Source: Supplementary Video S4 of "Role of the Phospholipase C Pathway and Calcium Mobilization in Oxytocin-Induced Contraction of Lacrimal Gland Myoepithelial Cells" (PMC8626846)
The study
The authors isolate myoepithelial cells, which surround the secretory acini and ducts of the tear-producing lacrimal gland, from mice expressing GFP under the α-smooth muscle actin promoter. They grow the cells in culture and test how they respond to the hormone oxytocin and what signalling is involved.

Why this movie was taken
It is part of the basic test of oxytocin on cultured cells. Passage 2 or 3 cells were plated at low density in 24-well plates so that individual borders could be followed, and oxytocin (10⁻⁷ M) was added. The movie is a single greyscale transmitted-light view of a field of several cells, from an inverted light microscope with a digital camera; no fluorescence is shown. The black bands at left and right are empty. Recording lasted 20 min in total after oxytocin was added; the frame interval is not stated, and there is no printed clock or scale bar. No untreated control appears in this movie.

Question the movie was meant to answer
Do the outline, size or attachment of the cells change during the 20 min after oxytocin, and if so, when and in which cells?

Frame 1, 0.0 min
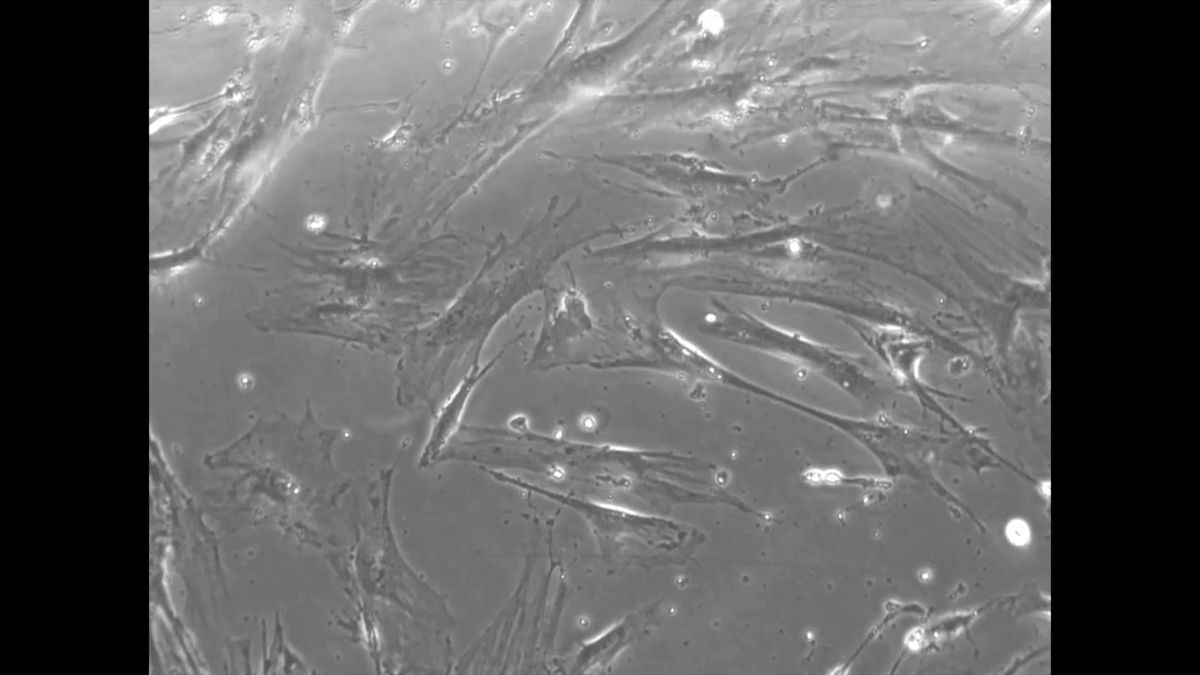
These are lacrimal gland myoepithelial cells, which in the gland wrap the secretory acini and ducts in a contractile basket. They are epithelial cells with a smooth-muscle-like machinery of α-smooth muscle actin and myosin. In mammary myoepithelium, oxytocin binds a Gq-coupled receptor, phospholipase C makes IP3, calcium rises, and calmodulin activates myosin light chain kinase, so the cell shortens and squeezes out milk. The experiment asks whether lacrimal cells answer the same hormone. On plastic there is no acinus to squeeze, so any tension must pull against the cells' own adhesions, and contraction should appear as retracting edges, narrowing bodies or detaching tips.

At the start the cells are well spread and anchored. Several are long spindles drawn into thin tapering processes; others, including two in the close-up, are broad, thin sheets with little phase contrast at their edges. Concave margins stretched between pointed corners suggest resting tension held at discrete adhesions, and the parallel streaks in many cells are probably actin bundles. Neighbours overlap in places, so one cell's pull could move another, but bare substrate exposes many borders. The few small, bright round bodies are probably loosely attached or dying cells and debris, present before any response can be judged.

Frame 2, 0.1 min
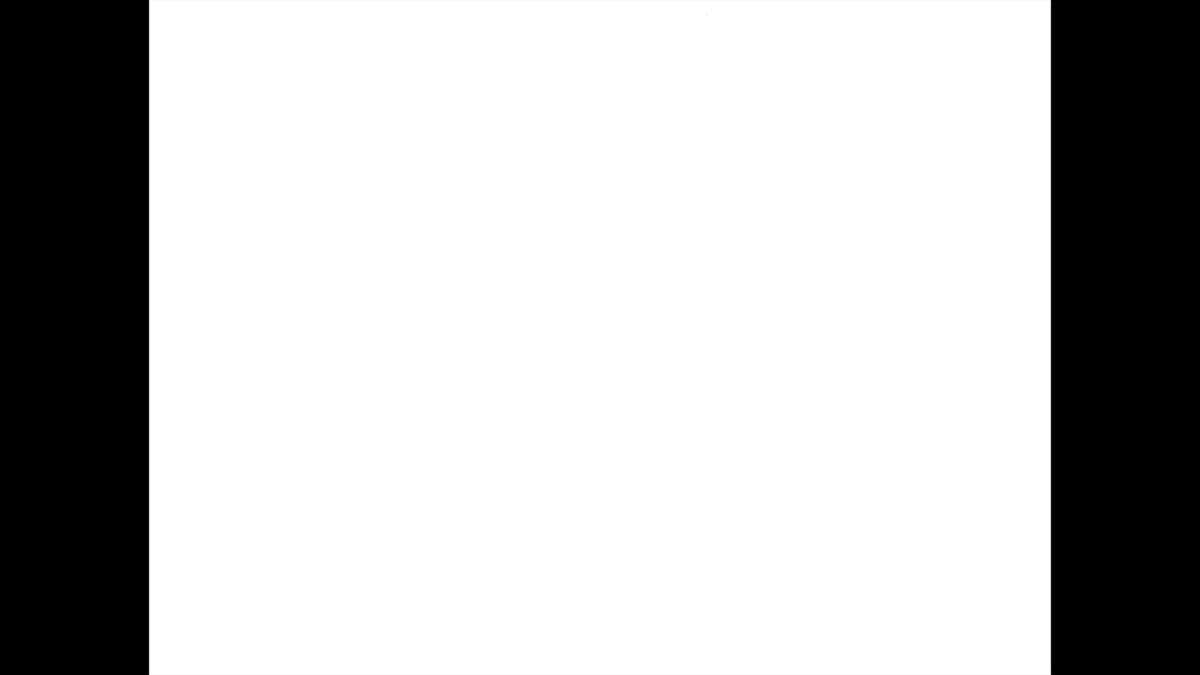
The cells cannot be read at this moment: the whole field is saturated white, bare substrate and cells alike, so this is an exposure or illumination change (possibly from handling the plate or a title transition) and not cells rounding up or detaching. Contraction would move individual edges at different rates and leave the empty substrate grey.

The blank does fall in the window when the earliest signalling could begin. In other oxytocin-responsive cells, receptor binding raises calcium within seconds, while myosin phosphorylation and shortening follow over seconds to minutes. Whether that has started here is unknown, and transmitted light would not show the calcium step anyway. The spread, anchored cells of the first frame therefore remain the baseline. The test is whether their tapered tips and concave margins occupy the same places when the image returns; if the view itself has shifted, all cells and debris would be displaced together.

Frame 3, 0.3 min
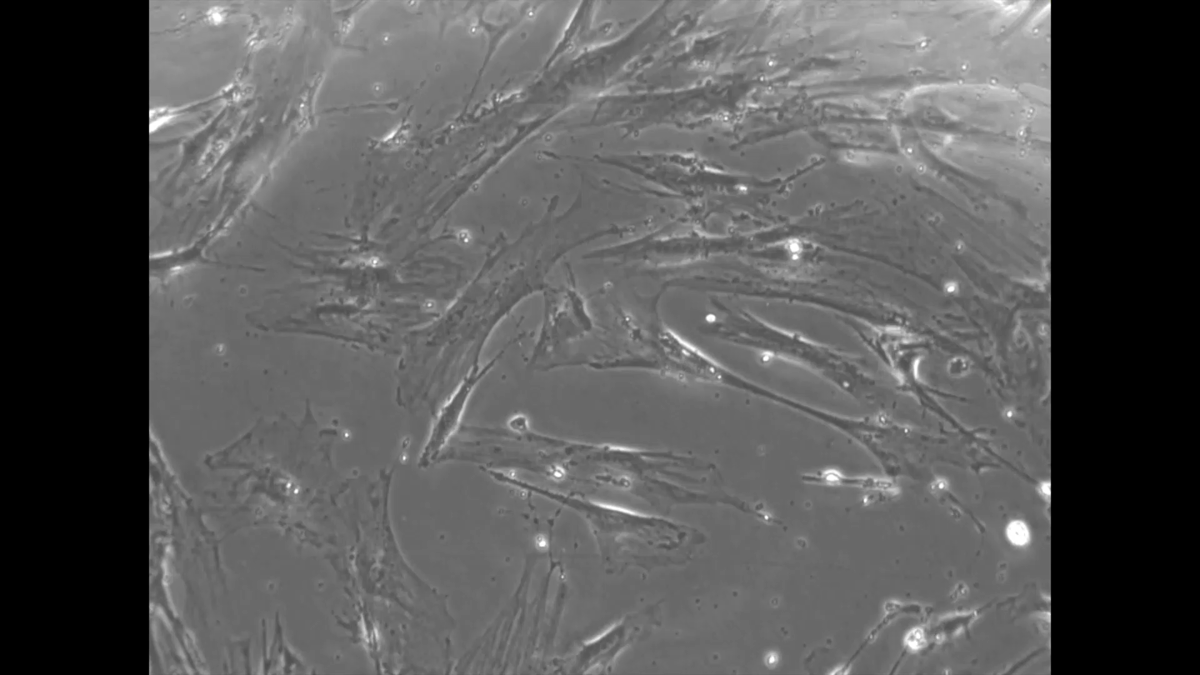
The myoepithelial cells are still spread and attached when the image returns, so the blank frame did not hide a mass rounding-up or detachment. Spindle cells still run out into fine tapered tips, broad cells remain thin sheets with fibre-like streaks, and concave margins still arch between anchored corners. Set against the first frame, these tips and margins lie where they were, within the small uncertainty left by the change in focus and brightness. The bright loose bodies, by contrast, have been redistributed, so the medium has moved, probably because the hormone was being added.

About 20 s in, a response could be under way without altering any outline. In smooth muscle, calcium rises and myosin light chain becomes phosphorylated within seconds, but a cell held by firm adhesions first builds tension almost isometrically and shortens only when its adhesions slip or release. Whether that is happening here is a guess. The bright flanks of some narrow spindles suggest thick, steep edges, which resting tension would also explain. Toward the brighter upper right, uneven illumination and blur make cell borders less reliable for judging retraction.

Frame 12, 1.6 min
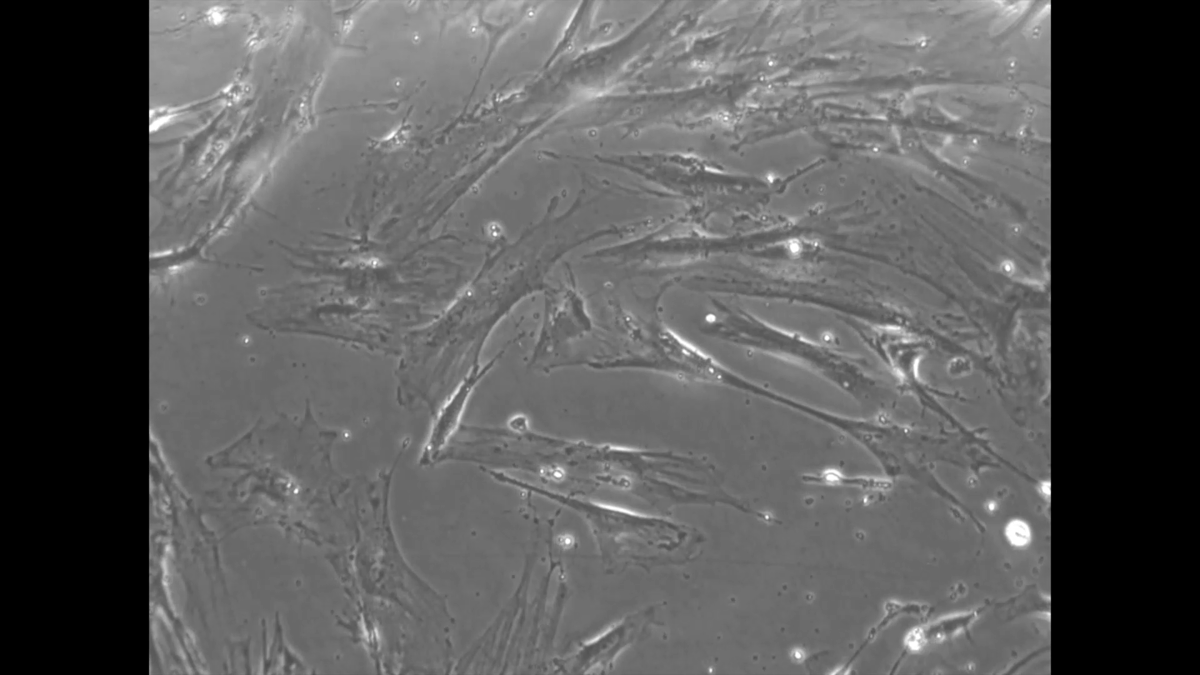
The myoepithelial cells hold their shape through the first minute and a half. Long spindles keep their tapered tips, the broad cells keep their pointed corners and concave margins, and none has clearly narrowed, let go or opened new bare substrate. Any increase in tension is therefore still borne by their adhesions, or too small to move an edge. These outlines cannot separate that near-isometric state from cells that have not yet responded, and the calcium step would be invisible here.

What does move is not cellular. Several small bright bodies glide steadily, mostly the same way, across cells and bare substrate alike, while others and all the cells stay put. They are probably unattached cells or debris carried by medium still flowing after the hormone was added. This refines the first note: some of these bodies are floating, so their displacement should not be counted as detachment. The upper-right borders read more clearly now only because the illumination has evened out.

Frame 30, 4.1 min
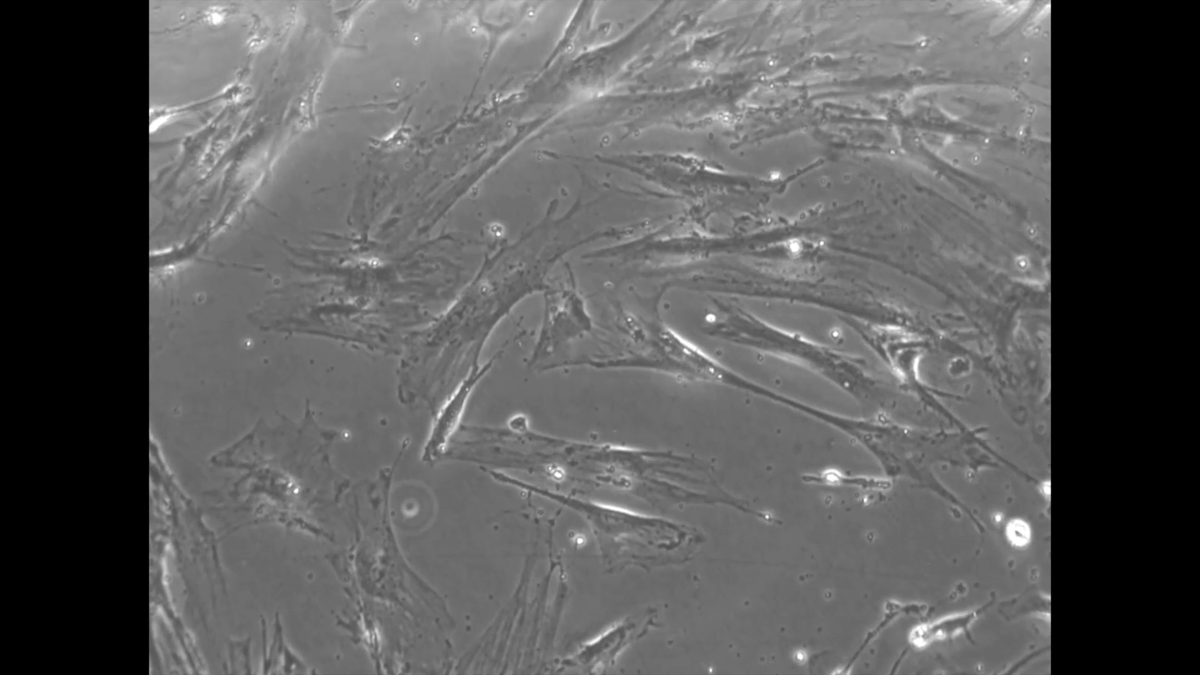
The myoepithelial cells are probably just beginning to shorten, at a few thin margins. The compact, phase-bright cell in the lower corner has been shifting toward its neighbour since about 2 min. That neighbour's thin edge has drawn back, so substrate now shows between the two where their ends seemed continuous. In the bottom-centre cell, the thin sheet beyond its bright body has thinned to a few dark strands, probably retraction fibres or folds left as the lamella withdraws. The broad cell at the lower left has begun drawing in its outermost corner, from about 3.3 min, and its lower border looks sharper, as if that thin margin were thickening. These shifts are small, and ordinary lamellar movement could produce any one of them, but they run inward in several separate cells.

Most spindles, including the overlapping group on the right, keep their tips and concave arches. If the hormone has raised myosin activity, strong adhesions still hold most of the load, and weakly anchored edges would be expected to yield first. The soft patches crossing the right-hand cells, and the ringed body beside the lower-left cells, are out-of-focus floating material, not cytoplasmic changes.

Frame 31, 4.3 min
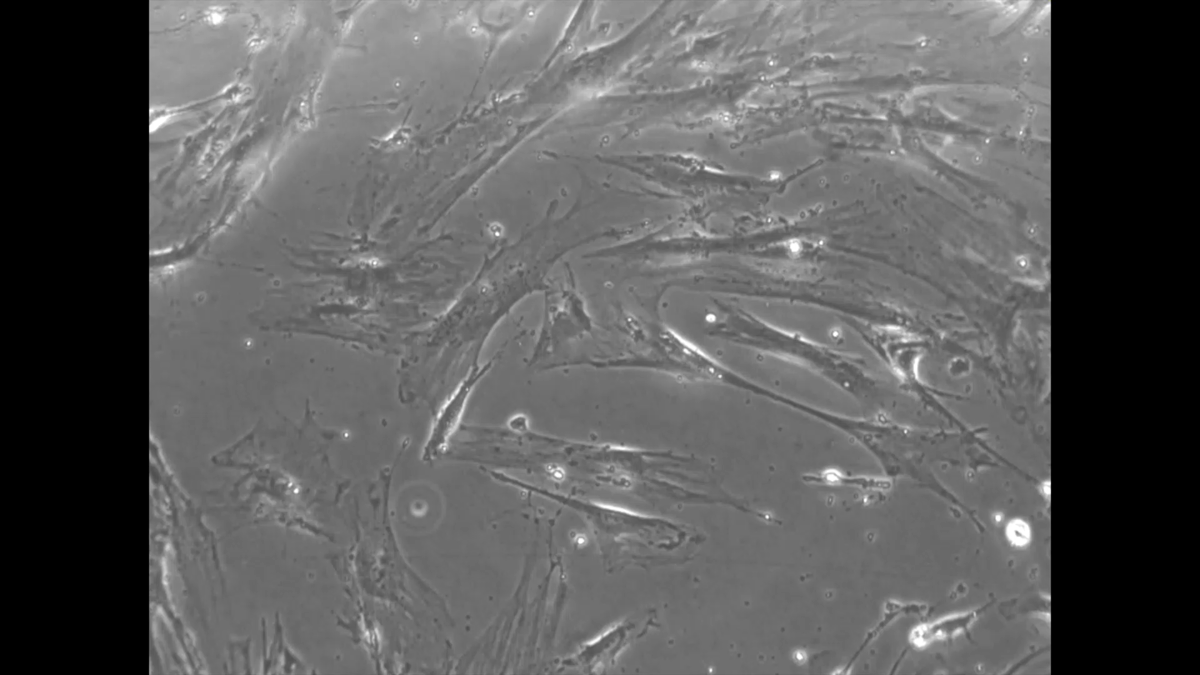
The myoepithelial cells did not visibly shorten or let go over these roughly 9 s. In the overlapping group on the right, the spindles keep their tips, the arches between their anchored ends and the narrow strips of bare substrate between neighbours, so their adhesions still hold. The compact cell in the lower corner and the broad lower-left cell, the candidates for early shortening, stay where they were at 4.1 min. Their small shifts have neither reversed nor visibly grown, so contraction there remains unproven.

The stillness argues against a sudden snap, which a failing adhesion under high tension would produce. It does not exclude slow shortening, since a margin creeping by a micrometre or so per minute would hardly move in this time. Slight differences in edge sharpness are probably focus, and the ringed body near the lower-left cells is still drifting, as expected for floating material.

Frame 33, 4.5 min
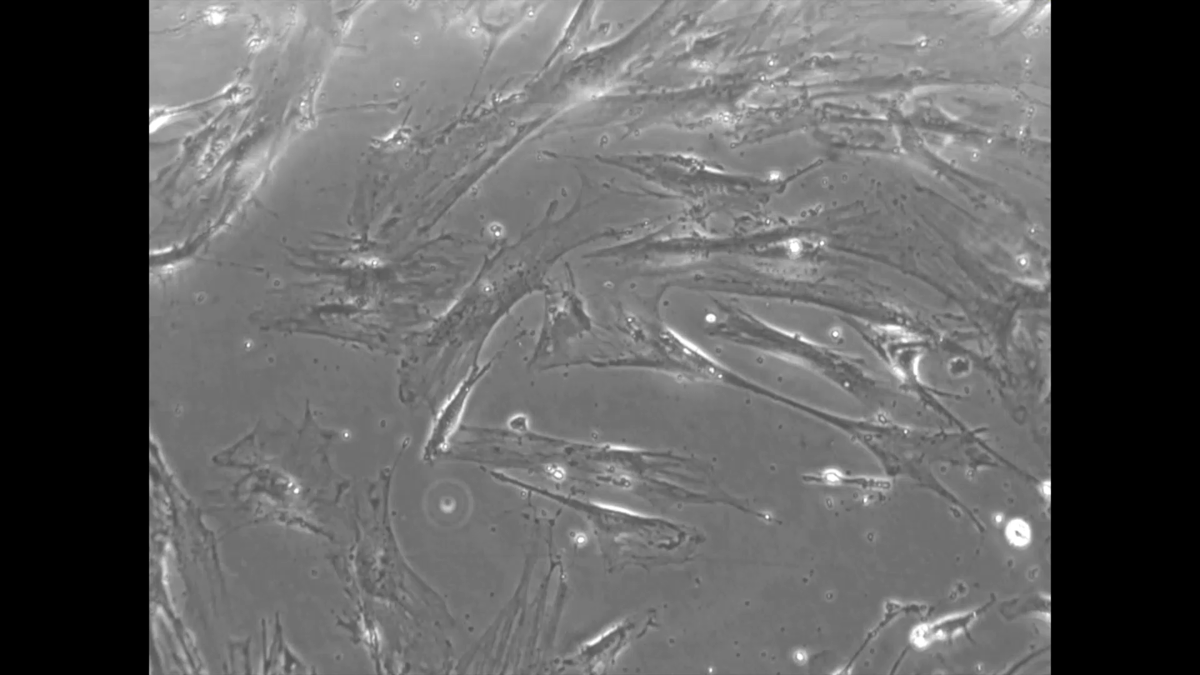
The myoepithelial cells show no sudden release over these 17 s or so, but the earliest responders keep creeping inward. In the right-hand group, the broad thin cell keeps its fibre-like streaks running toward the same corner, the spindles beneath it keep their tips, and the lens-shaped strips of bare substrate between them are no wider. The lower-left cell's outer corner and the large upper-left cell's margin move only just measurably, in the inward direction, while attached debris beside them stays put.

The absence of a jump makes a fast, twitch-like contraction around this time unlikely. A slow, sustained response, in which myosin tension builds against adhesions and margins give way gradually, fits better, although spontaneous edge movement could look the same. The only large displacement is the ringed floating body, which drifts past fixed cells and so reflects residual flow in the medium rather than cell pull. Small contrast differences in the right-hand cells are no larger than focus flicker.

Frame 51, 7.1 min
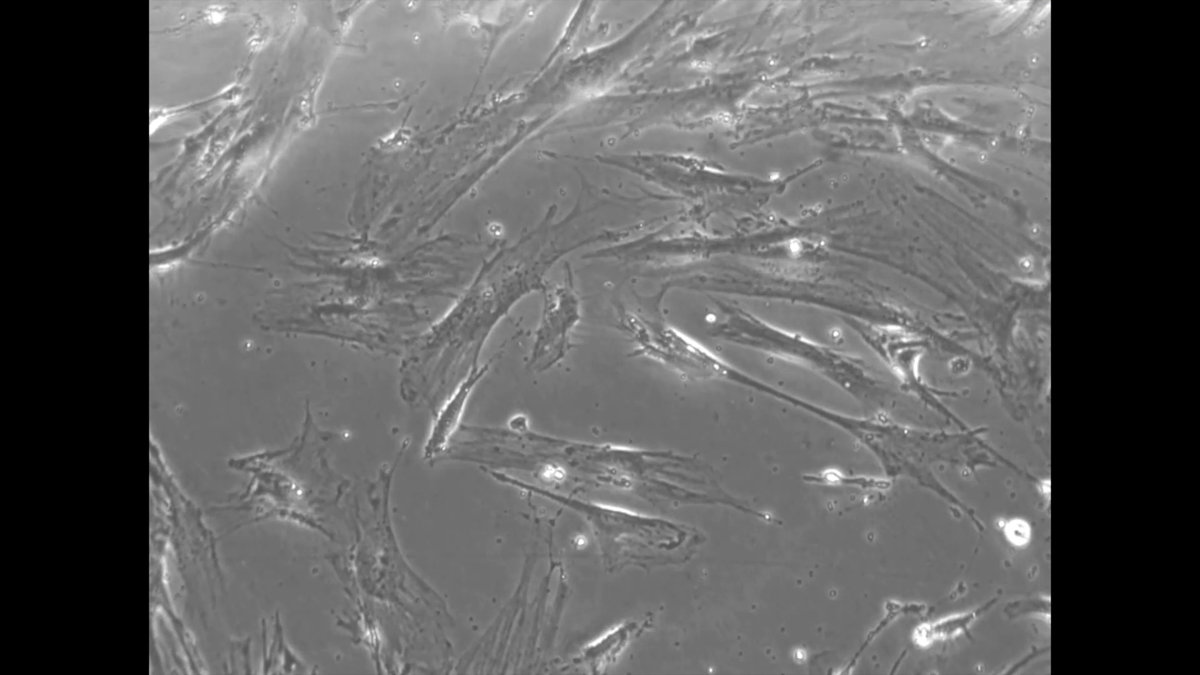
Myoepithelial tension has now broken a contact. The small triangular cell in mid-field and the bright-flanked spindle to its right were joined by a thin sheet with a taut, concave lower margin. That bridge was intact at 6.1 min, had parted by 6.2 min and was a wide gap by 6.7 min, with slower widening since. Both sides recoiled: the small cell narrowed, and the spindle's end bunched up with frayed points that are probably retraction fibres still stuck to the substrate. A release within one frame interval, about 9 s, that then slows suggests stored actomyosin tension let go when a junction or adhesion failed.

The broad lower-left cell also yielded. The thin upper margin between its outer corner and its spike gave way at about 5.5 min and became a thick, concave edge. Its outer corner, creeping until then, has moved faster since about 6.6 min, which strengthens its earlier candidacy. Most spindles keep their anchored tips, so the response is uneven. The timing fits oxytocin-driven contraction, but without a control spontaneous retraction remains possible. The ringed floating body has come into focus and drifted over a spindle, so the new brightness there is not cellular.

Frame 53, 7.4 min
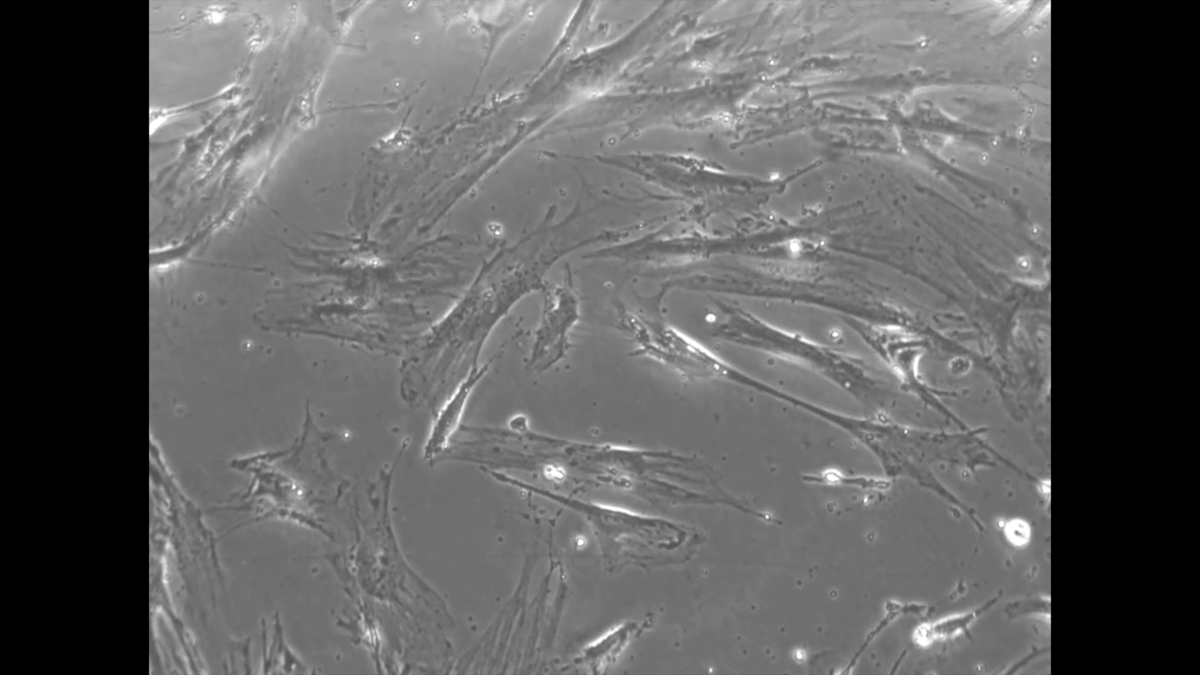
The two cells that lost contact are settling, but not fully at rest. Over these 17 s or so, the small cell's facing edge still retreats slightly from the gap, while the spindle's bunched end keeps its frayed points and moves little. Fine strands still project from the small cell's facing edge, probably retraction fibres holding it to the plastic. The quick recoil has therefore given way to a slow creep against the remaining adhesions. Neither cell re-extends a lamella into the gap, so there is no sign yet of relaxation or respreading, although this interval is too short to exclude either.

The broad lower-left cell is clearly still shortening: its outer corner slides inward and the base of its spike is drawn toward the body, while attached debris beside it does not move. Other spindles keep their anchored tips. A quick release followed by creep fits a local adhesion failure better than a synchronous twitch, and it does not by itself identify oxytocin as the trigger.

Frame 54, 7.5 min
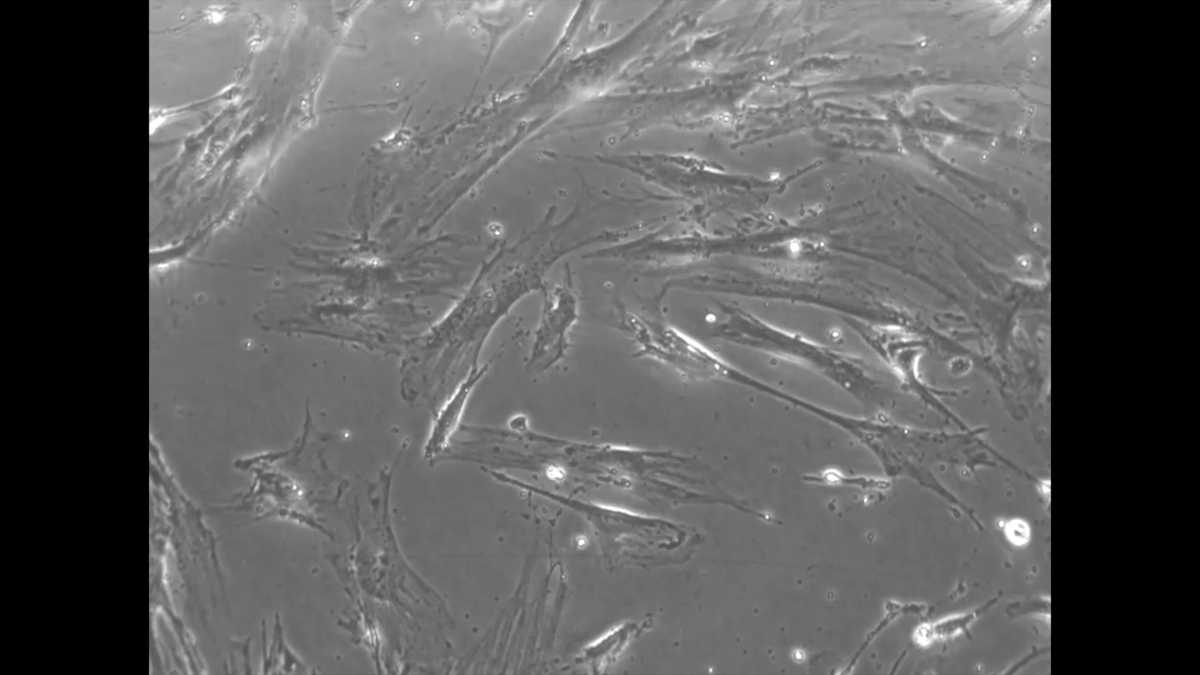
The broad lower-left cell is now pulling its outer corner in quickly, with a displacement obvious even over these 9 s or so and faster than in the previous interval. An accelerating corner suggests its adhesions are giving way under load, so that a growing share of the tension goes into shortening. Across the broken contact in mid-field, the small cell's facing edge also draws back a little, so the gap is still opening slowly.

The group on the far left holds. Its broad, streaked cell keeps its pointed lower corner and the ragged ends of its parallel, probably actin-rich bundles, and the thin strands reaching toward it from the neighbouring sheet keep their length and angle. Such slender processes carry little adhesion, so a strong new pull in either cell would probably shift or detach them early; none is seen. That contrast between close neighbours keeps the response uneven and leaves oxytocin's role unproven.

